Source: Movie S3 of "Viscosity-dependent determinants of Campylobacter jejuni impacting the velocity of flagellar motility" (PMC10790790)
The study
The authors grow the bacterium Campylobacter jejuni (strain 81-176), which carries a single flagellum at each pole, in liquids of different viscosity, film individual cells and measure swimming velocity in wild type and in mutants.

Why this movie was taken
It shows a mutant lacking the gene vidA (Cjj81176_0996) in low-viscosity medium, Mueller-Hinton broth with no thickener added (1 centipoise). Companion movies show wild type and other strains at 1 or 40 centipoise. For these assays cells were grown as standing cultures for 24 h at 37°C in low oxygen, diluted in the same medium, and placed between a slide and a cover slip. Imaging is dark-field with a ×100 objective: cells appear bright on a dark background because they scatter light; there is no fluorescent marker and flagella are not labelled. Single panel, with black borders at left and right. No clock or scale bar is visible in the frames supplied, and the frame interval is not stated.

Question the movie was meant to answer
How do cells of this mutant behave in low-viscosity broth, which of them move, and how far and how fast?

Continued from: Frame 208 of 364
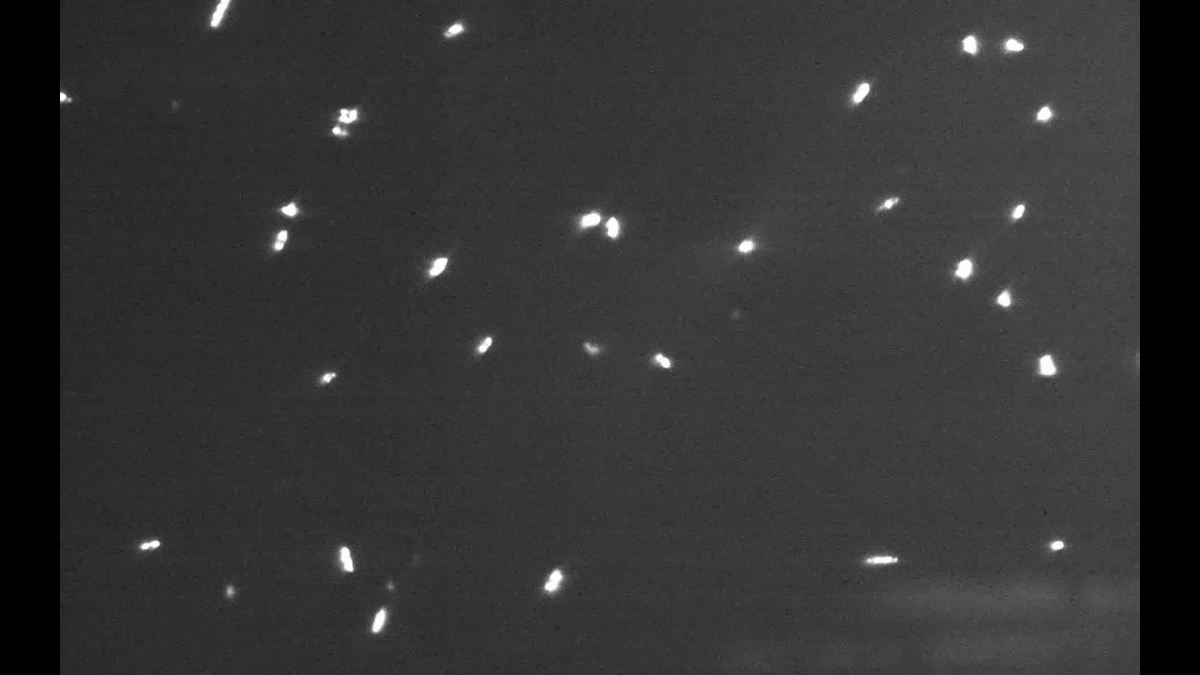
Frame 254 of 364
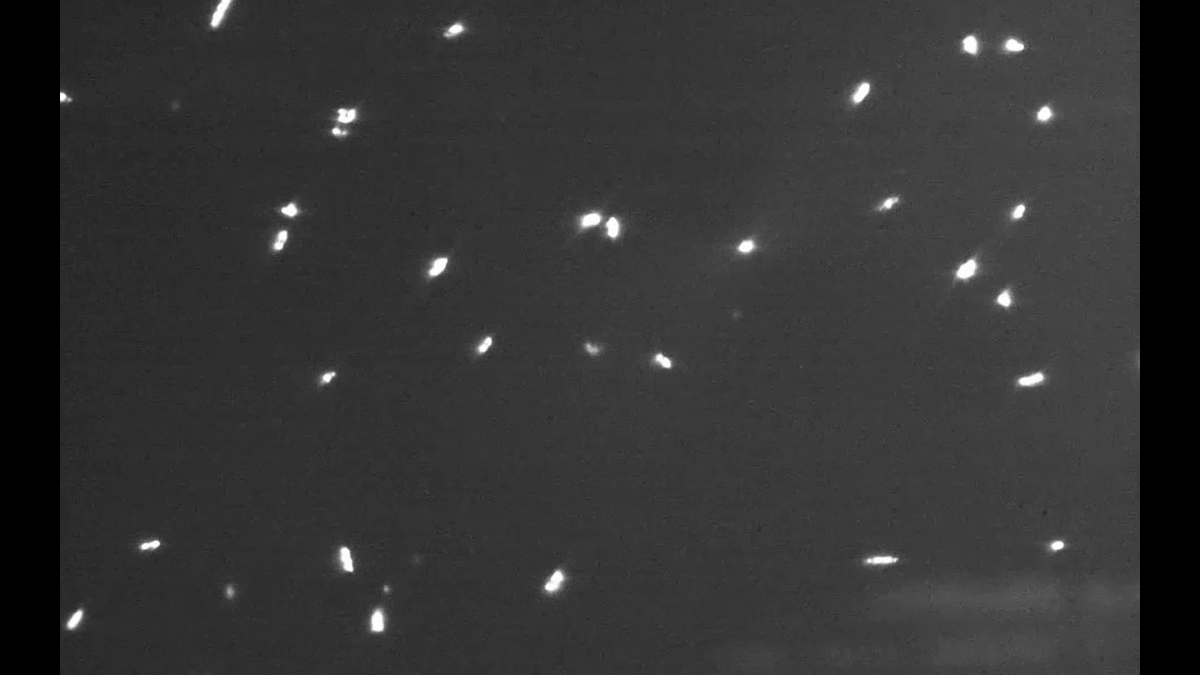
A second possible *vidA* mutant swimmer enters at the lower left. It was absent until late in the interval, then advances close to a body length up and into the field, roughly along its own diagonal axis, as thrust from a polar flagellum would produce. With one visible step, diffusion or local flow remains possible.

The free body at the right still looks passive. It sinks toward the lower edge with pauses, then edges inward and slightly back as it swings from steep to nearly horizontal, gaining less than a body length overall. It now looks like one slim rod, as expected for a single cell turning flat into the focal plane.

Near the bottom, the tethered rod drops by about two thirds of its length and springs back up, twice over, and the second time it also swings through upright to the opposite lean. Its companion sinks and rises with it each time, which favours a link over local flow.

The thick rod above the free body tilts in place; most others stay fixed.

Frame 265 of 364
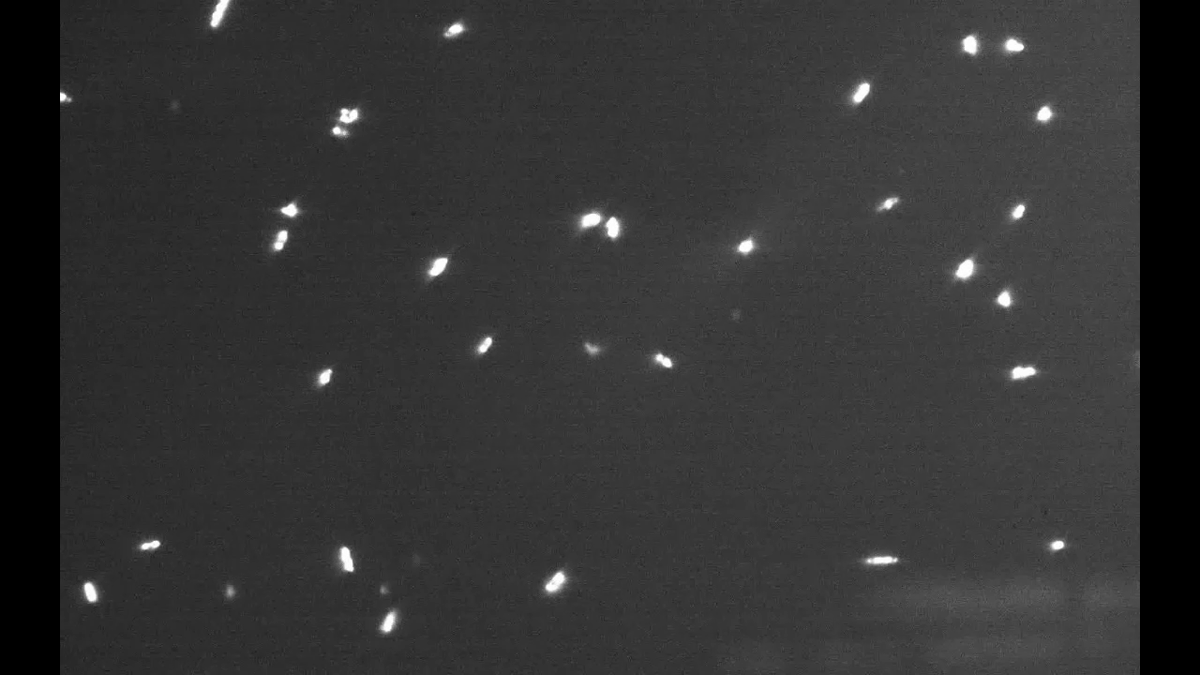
The second candidate swimmer, at the lower left, now looks more like a drifting *vidA* mutant rod than a driven one, so frame 254's case for polar thrust weakens. It advances only a little over one body length, in small steps with no run. Its axis swings from diagonal through upright to leaning the other way, while its course stays up and slightly inward. The free body at the right also edges upward, by less than half its length, so a weak local current plus Brownian turning could explain both; a feeble motor remains possible. That right-hand body again shows two lobes without becoming any larger, so it is probably a constricting cell or a helical rod seen obliquely rather than two cells.

Near the bottom, the tethered rod stays steep, then tilts and shifts sideways by about a third of its length. It and its companion smear at the same moment, suggesting a brief shared kick and favouring a link. One rod left of centre pivots late; most others stay fixed.

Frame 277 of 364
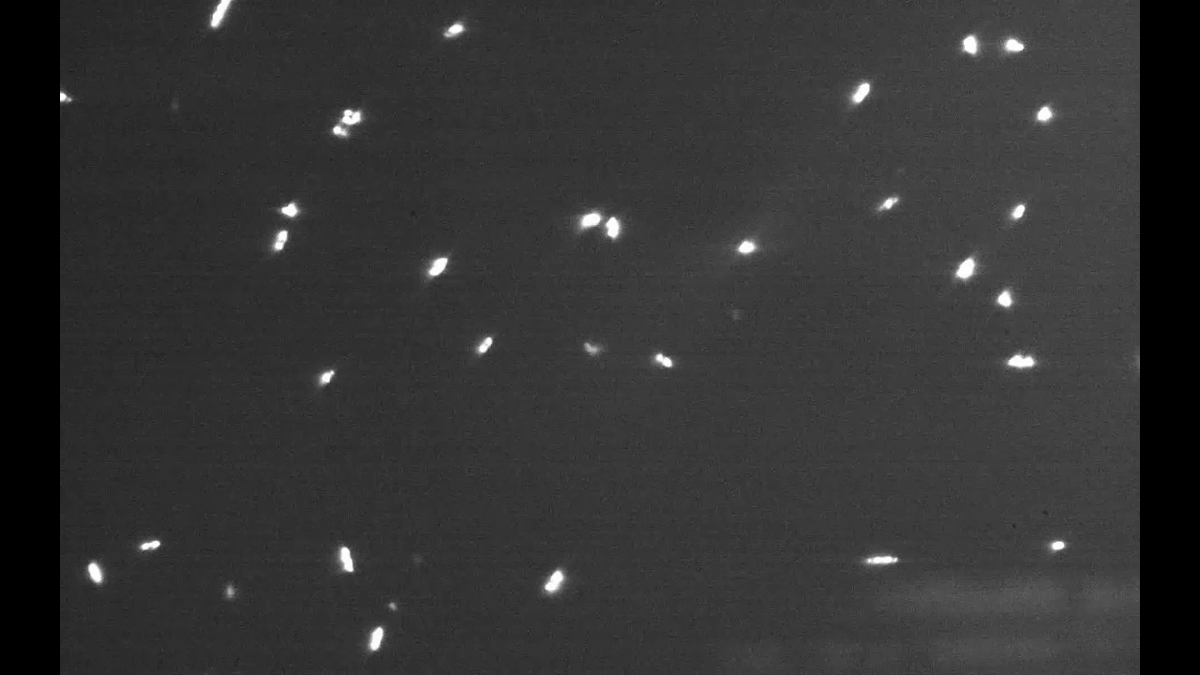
The free *vidA* mutant rods are still probably carried rather than swimming. The lower-left rod creeps up by nearly a body length in small, fairly even steps, leaning progressively away from its upward, slightly inward course; sustained polar thrust should align the two. The free body at the right rises again too, by less than half its length, while rocking between horizontal and diagonal. Their repeated shared direction strengthens the case for a weak current plus Brownian turning, although feeble motors cannot be excluded.

Near the bottom, the tethered rod holds still, then drops abruptly by most of its length, smears while tilting, and settles. Its companion streaks and moves down at the same time, again favouring a slack link. This jump opposes the upward drift of the free rods, so uniform flow cannot cause it; a brief flagellar turn or a thermal kick could.

The compact cell right of centre pivots slightly in place. Most others remain fixed, and no cell makes a fast run.

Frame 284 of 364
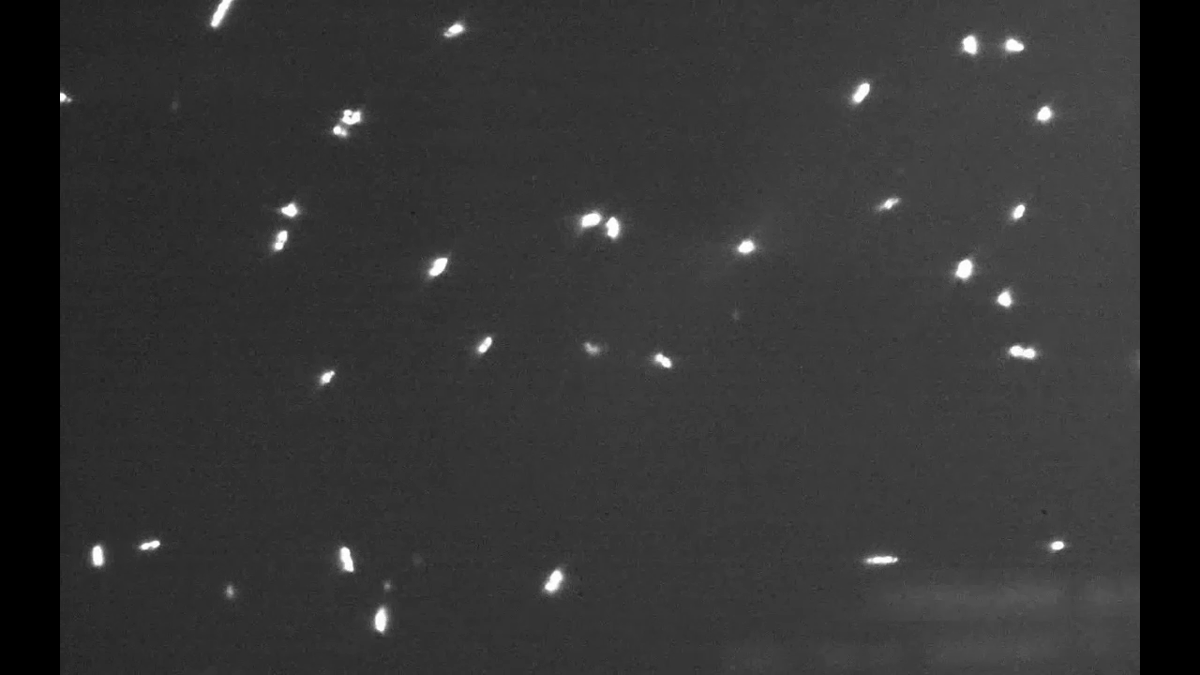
The tethered rod near the bottom jumps again, while the free *vidA* mutant rods only creep, so the shared upward direction does not mean a shared push. The rod rises by about two thirds of its length and tilts upright between two successive images, and its companion rises almost exactly as far in the same step. The lower-left rod climbs by less than a body length while swinging from leaning to upright, and the free body at the right rises by about a third of its length, both in small steps spread over the interval. A flow strong enough to throw the rod would have carried the free rods much further. The jump is more likely the tether snapping between two positions, set off by a flagellar turn or a thermal kick.

Every third frame of the movie repeats the one before, so the moments when all cells stand still together are not biology; the jump and its shared timing remain when the repeats are left out.

The thick rod above the free body tilts toward upright in place. Most others stay fixed, and none makes a run.

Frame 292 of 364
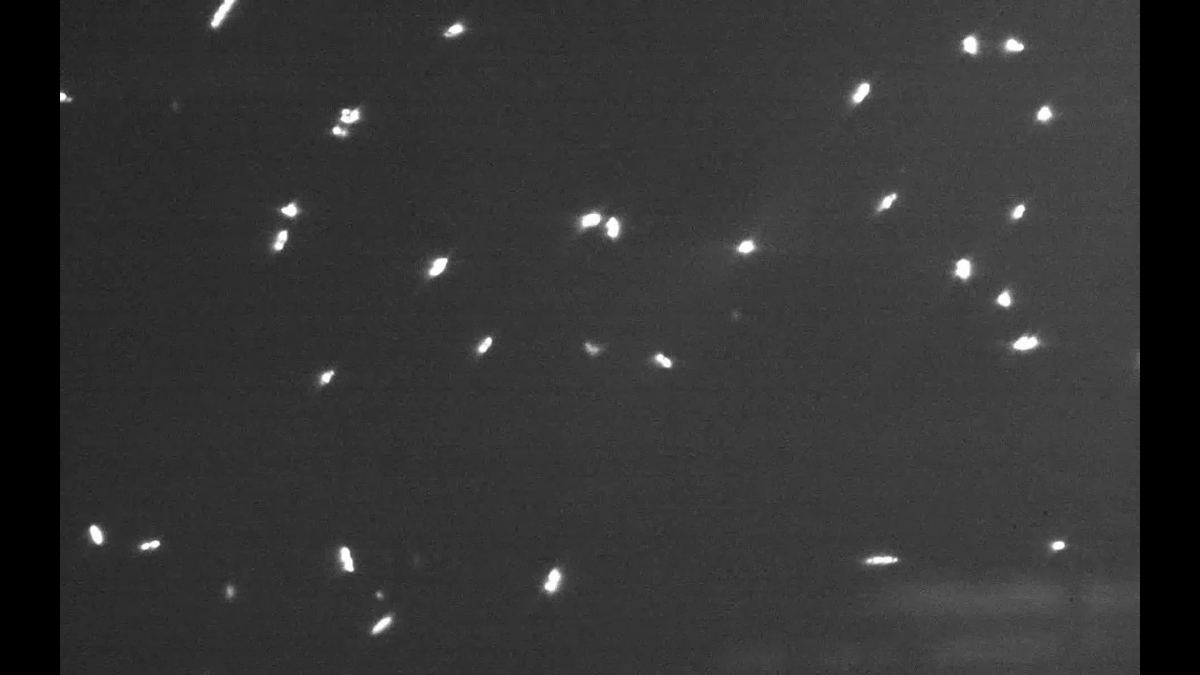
The mobile *vidA* mutant cells follow different courses, as separately held or drifting bodies should. The lower-left rod climbs by a little under one body length in small steps, and the free body at the right rises by about a third of its length. Near the bottom, however, the tethered rod stays steep for most of the interval and then swings well over toward horizontal, its centre sinking slightly. Its companion moves down and sideways over the same steps, opposite to the rod's upper pole but at a nearly constant distance, so the link is probably flexible rather than absent.

The lower-left rod climbs nearly along its axis at first, then tilts away without turning its course. Weak current plus Brownian rotation still fits best, although slow flagellar thrust is not excluded.

The slim rod at upper right and the thick rod below it pivot in place, as loosely attached cells would. Most others stay fixed, and none makes a fast run.

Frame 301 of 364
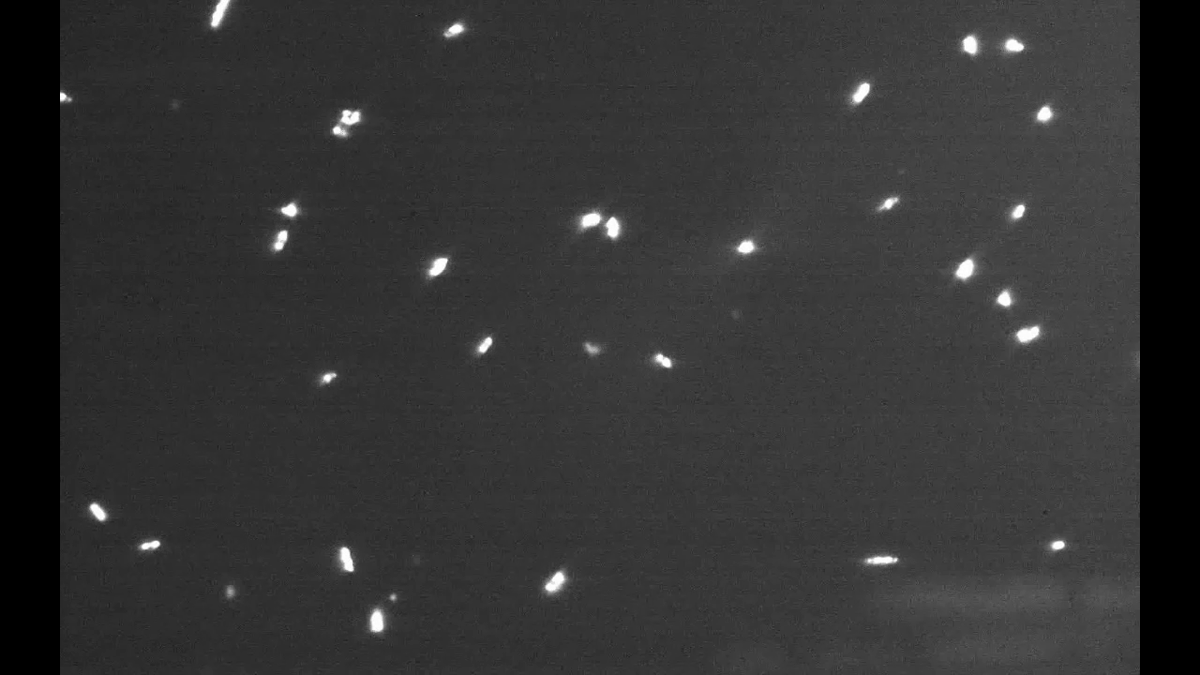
The lower-left *vidA* mutant rod is still probably carried rather than driven: it climbs about one body length in small, fairly even steps, while its axis leans further from its upward course. The free body at the right also rises, but only about a third of its length, rocking as it goes. Cells at different heights above the glass would drift at different rates, since fluid slows near the surface, so one weak current could move both; feeble flagellar thrust in the faster rod is not excluded.

The tethered rod near the bottom behaves differently. It sinks by about a third of its length, then swings through upright to the opposite lean and rises back, ending upright. Its companion sinks too, then streaks sideways during that swing, opposite to the rod's upper end. The two still stay about one rod length apart and move in the same steps, so a bending link explains this better than stirring of a loose particle; a brief flagellar turn or thermal motion could start the swing.

Several other rods, including the thick one at the right, tilt in place. Most stay fixed, and none makes a fast run.

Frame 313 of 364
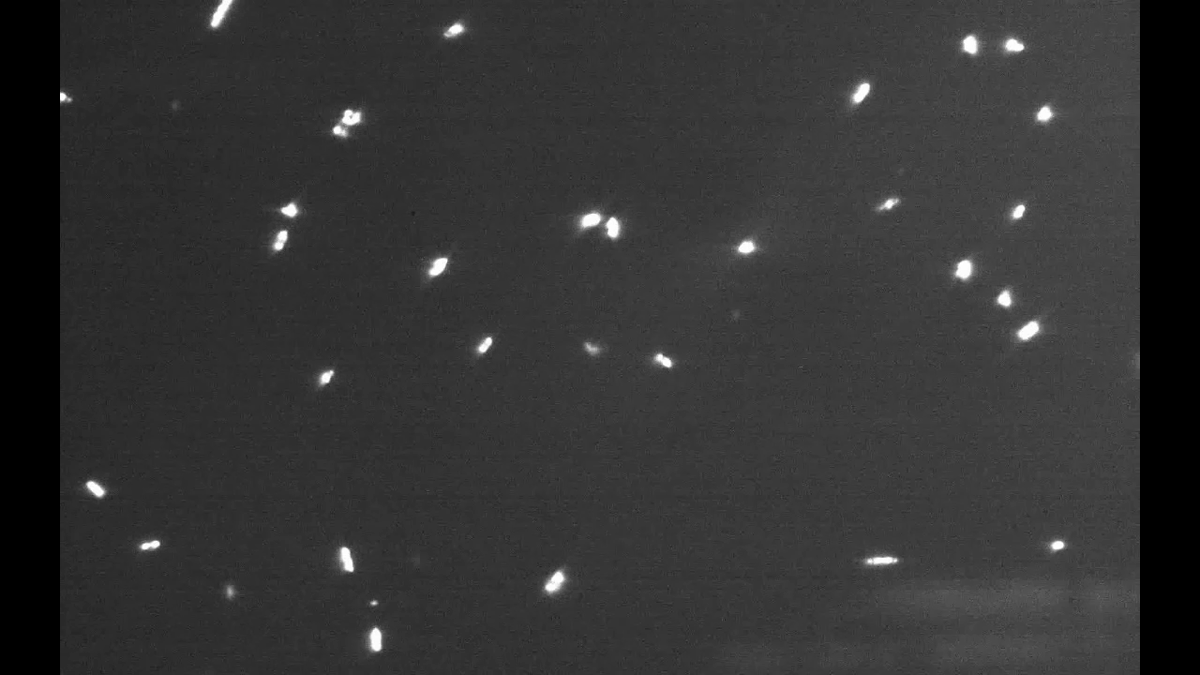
The rod near the bottom and its tiny companion keep moving as a linked pair. The rod drops and leans over, springs part of the way back, then drops again and swings upright, ending about two thirds of its length lower. Its companion rises slightly at first, then goes down, up and down with the rod and finishes directly above the rod's upper pole. A flexible, unseen link such as a flagellum could keep it there, and none of this requires a running motor.

The lower-left *vidA* mutant rod keeps climbing, again by about one body length in small steps, while its axis flattens across its course. The free body at the right rises by less than a quarter of its length as it rocks between flat and steep. Weak current plus Brownian turning still explains both best, with feeble thrust in the faster rod not excluded.

One small rod left of centre and the thick rod at the right tilt in place; most others stay fixed, with no fast run.

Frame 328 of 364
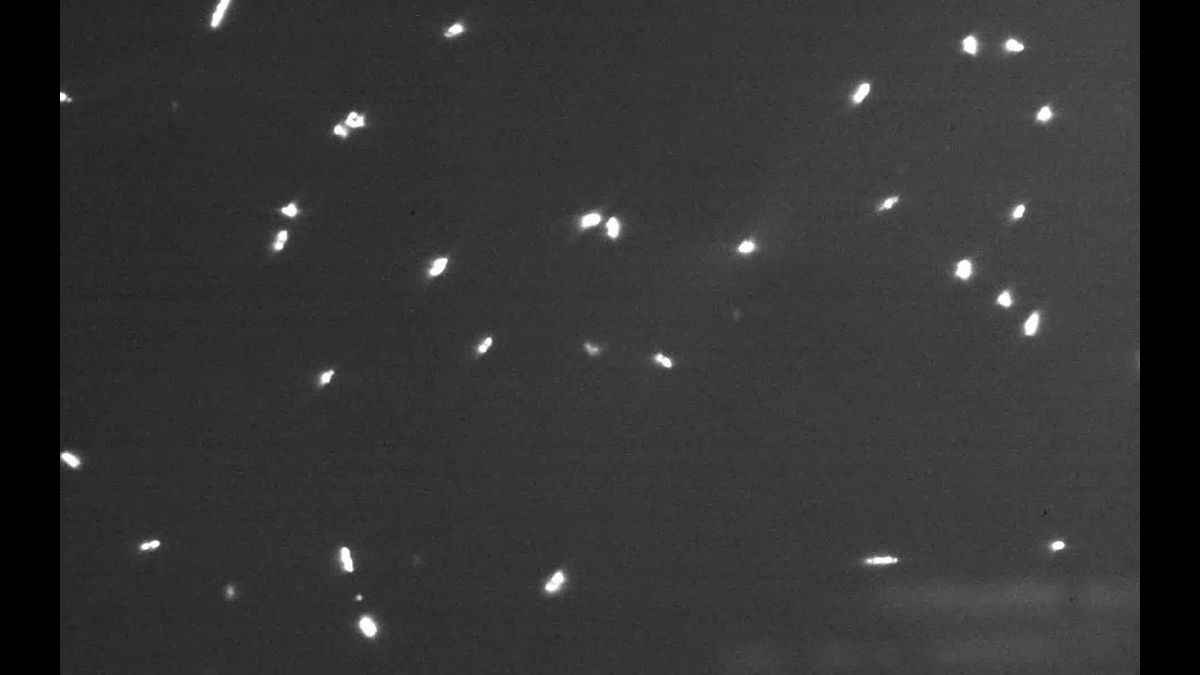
The lower-left *vidA* mutant rod gives a better case for slow swimming, though drift still fits. It moves about one and a half body lengths, fairly evenly and then more slowly, toward the left edge, and its course now lies within a modest angle of its axis. This weakens the persistent axis–course mismatch I used against thrust. The free body at the right does not share the leftward move, so one broad current is a poor explanation.

Near the bottom, the tethered rod first rotates in place by almost fifty degrees, and its companion sweeps sideways beyond the upper pole by about half a rod length, at a nearly unchanged distance. It therefore swings with the rod, as a linked body should, and does not report a local current. The rod then jumps up and left by about half its length, smearing as it swings, and the companion smears in the same image.

The free body at the right rocks between flat and steep but rises only about a quarter of its length, as Brownian turning would predict. The upper-left cluster rearranges slightly; most other cells stay fixed, with no fast run.

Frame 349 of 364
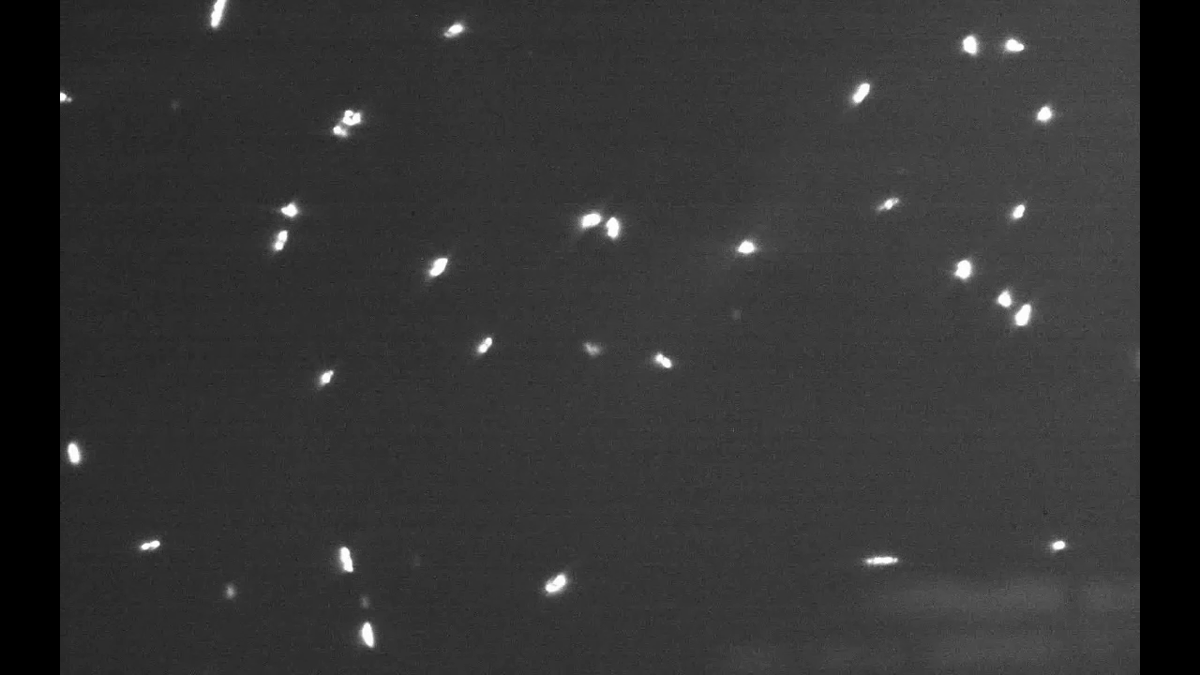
The lower-left *vidA* mutant rod stops making headway, so frame 328's case for slow swimming weakens. It stays beside the left edge and turns from diagonal to nearly upright, shifting by no more than about a third of its length. A touch on the glass or the end of a current could have stopped it, though a motor that stops is also possible.

The tethered rod near the bottom drops and tips toward horizontal, smears as it rises, then drops slightly again and ends upright. Its companion goes down, returns and goes down with it, as a linked body would. The lower-left rod does not share these moves, which argues against broad flow.

The free body at the right rocks between flat and steep but gains less than half its length, ending beside a fixed cell, as Brownian turning would allow. Most others stay fixed, with no fast run.

